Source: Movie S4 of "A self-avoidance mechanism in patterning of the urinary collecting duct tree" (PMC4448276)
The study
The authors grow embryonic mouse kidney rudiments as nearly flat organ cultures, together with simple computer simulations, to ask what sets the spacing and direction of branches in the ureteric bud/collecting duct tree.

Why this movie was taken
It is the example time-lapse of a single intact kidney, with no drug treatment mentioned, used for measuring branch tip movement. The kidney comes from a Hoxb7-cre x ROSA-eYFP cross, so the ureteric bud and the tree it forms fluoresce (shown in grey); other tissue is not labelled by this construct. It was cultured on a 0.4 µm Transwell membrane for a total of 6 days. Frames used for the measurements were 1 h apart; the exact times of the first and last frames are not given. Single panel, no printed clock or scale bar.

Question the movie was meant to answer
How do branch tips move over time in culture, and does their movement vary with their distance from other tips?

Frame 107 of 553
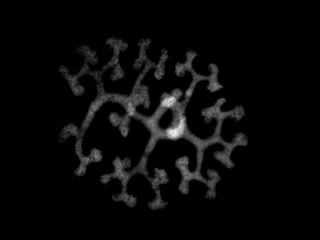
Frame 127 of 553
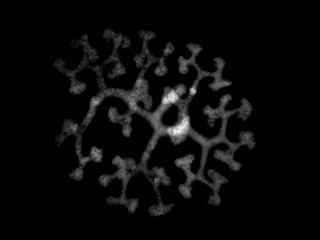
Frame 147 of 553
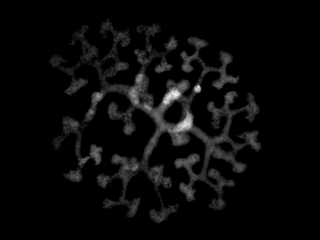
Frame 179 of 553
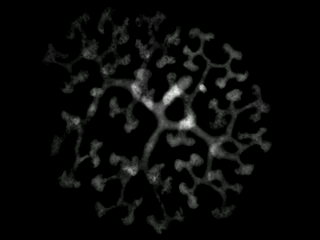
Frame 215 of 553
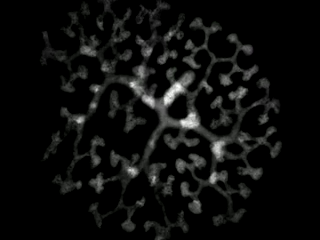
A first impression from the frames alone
Branch ends that meet a duct extend along it, toward the tree centre, instead of simply crossing. Frames: the bright overlap starts near the outer part of the blunt stump (107-127), lengthens along the stump (158-190), curves onto the central junction (253-316) and becomes a row of lobes there (347 onward). On the left main duct a small bright spot (142-158) also becomes a patch elongated along the duct (174-253), then a finger, then rounded lobes beside the duct (284-363). Inference: the basal surface or stromal sheath of a mature duct may act as a permissive track, so tips ignore or even follow ducts while staying apart from other tips. This goes beyond absence of repulsion by ducts. Alternatives are confinement between duct and membrane, or a patch that only looks elongated because two tubes are projected together.

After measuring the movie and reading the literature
Kidney branch tips overlap ducts in varied directions
In one flat-cultured mouse kidney, five places where a growing branch end overlapped an older duct gave mixed results: only one spread mainly toward the tree centre, and at three of the five a lobe came out on the other side, so the movie does not show that tips follow ducts inward.

What cannot be tested comes first. This is one kidney in projection, with no depth data and no second movie, so overlap of two tubes is inferred. A brightness test did not cleanly confirm it: bare duct plus free tip reached only 0.62-0.81 of patch brightness. Guidance itself is untested.

The file holds 148 distinct images, so four frames are about one hour. Five places were accepted as a branch end overlapping an older duct; two other bright patches were dropped because no tip was seen meeting a duct.

The reader's best example is partly real. On the ureter-like stump the inner edge of the patch moves from about 19 to 9 px from the central junction between frames 119 and 159, under several thresholds and landmark jitter. That is about 1.0 px/h, against 1.36 px/h for outward growth of the tree. It then nearly stops; patch length is flat between frames 163 and 187, and the later curving is only 2-3 px relative to a hand-placed junction.

The general claim does not hold. Spread mainly toward the centre occurs in 1 of 5 overlaps. The left duct patch gains at most 3.5 px inward and more outward, the lower-right one spreads both ways, and the right secondary one runs away from the centre. Nor is crossing replaced: a far-side lobe appears at 3 of 5, including a sister lobe at the stump itself. Against my reading, 4 of 5 overlaps do elongate along their duct at some time. But bright overlap is confined to the duct's outline, so a long overlap must look aligned (inference, not quantified). Weak, directionless alignment or physical confinement therefore remains open.

The most economical account is that branch ends lying over or under ducts keep growing and splitting. The source paper's Methods acknowledge such crossing in thick cultures, although its Discussion says crossing shadows do not occur. Fig 5a shows the central overlaps without comment. Text S2 makes stalk repulsion an adjustable quantity, so the model does not settle the point. Spreadsheet S1 could not be opened.

Among papers opened, node retraction describes inward movement of branch points, mostly later in culture, and the branching-annihilating model proposes that tips stop near ducts. What is left as new is a small count in one movie: five overlaps, far-side lobes at three, elongation along the duct in four, mainly inward in one.

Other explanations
1. Ducts as a track leading to the tree centre (reader's inference), about 5%. For: stump lobe, 1 of 5. Against: 4 of 5 overlaps do not go mainly inward; far-side lobes at 3 of 5.
2. Directionless alignment along the duct, by contact or by physical confinement between duct and membrane, about 20% together. For: elongation along the duct in 4 of 5. Against: far-side lobes in 3 of 5, and the selection effect above. Biochemical and physical causes cannot be separated here.
3. Local duct thickening, folding, or display/focus change, about 10%. For: patches brighter than the simple sum; one bright dot arises inside a thin branch and becomes a side lobe without a visible arriving tip, so not every bright patch is an overlap. Against: arrival of a tip seen for 3 of 5, and lobes that leave the outline.
4. Node retraction (PMC4299504), about 5% for the early stump advance. It reports none in the first 2 days and weak examples from 2.5 days in conventional culture; this advance is about 30-40 h after frame 1, whose own culture age is unknown. It may contribute to the later junction reshaping.
5. Drift or stretching: the front gains about 11 px on the junction while the stump lengthens about 2 px between f94 and f158, so not the main cause of the early advance.

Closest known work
Nearest: PMC4448276 (opened, source): same movie; displays the overlaps in Fig 5a and says thick cultures allow crossing over/under; does not analyse tips on ducts. Left as new: only the description and count of five overlaps in this movie.
PMC4299504 (opened): same group, cultured collecting-duct trees; branch nodes move centripetally. Same: shift toward the centre. Differs: nodes of connected branches, later in culture.
PMC5610190 (passages read): tips become inactive near neighbouring ducts; low ductal crossover frequency in the near-2D mammary gland; models kidney in 3D and suggests self-avoidance may cooperate with termination. Same: tip meets duct. Differs: here some branch ends continue past a duct in a flattened explant.
Not opened, search openings only: PMC4760680, PMC3219680, PMC3877229; none of the openings mentions tips tracking ducts. No such paper was found in the 9 searches made.

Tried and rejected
Whole-frame drift: too small per step, and junction-anchored measurement keeps the stump advance. Additivity: sum 0.62-0.81 of patch, some sample points poorly placed; against a clean two-tube proof. Landmark-free tracking: reference points missed the duct at f119-135 (areas 1,237-1,513 px), not used there. A check edge jump to 18.5 px at f356 is the patch breaking into lobes. Fixed far-side boxes: clean for early left and the stump, confounded for lower-right main because the duct started inside the box. Upper-right dot and lower-left patch were first counted as overlaps and then removed, because no tip was seen meeting a duct. Heading-versus-duct statistics not run: five overlaps and a built-in selection bias.

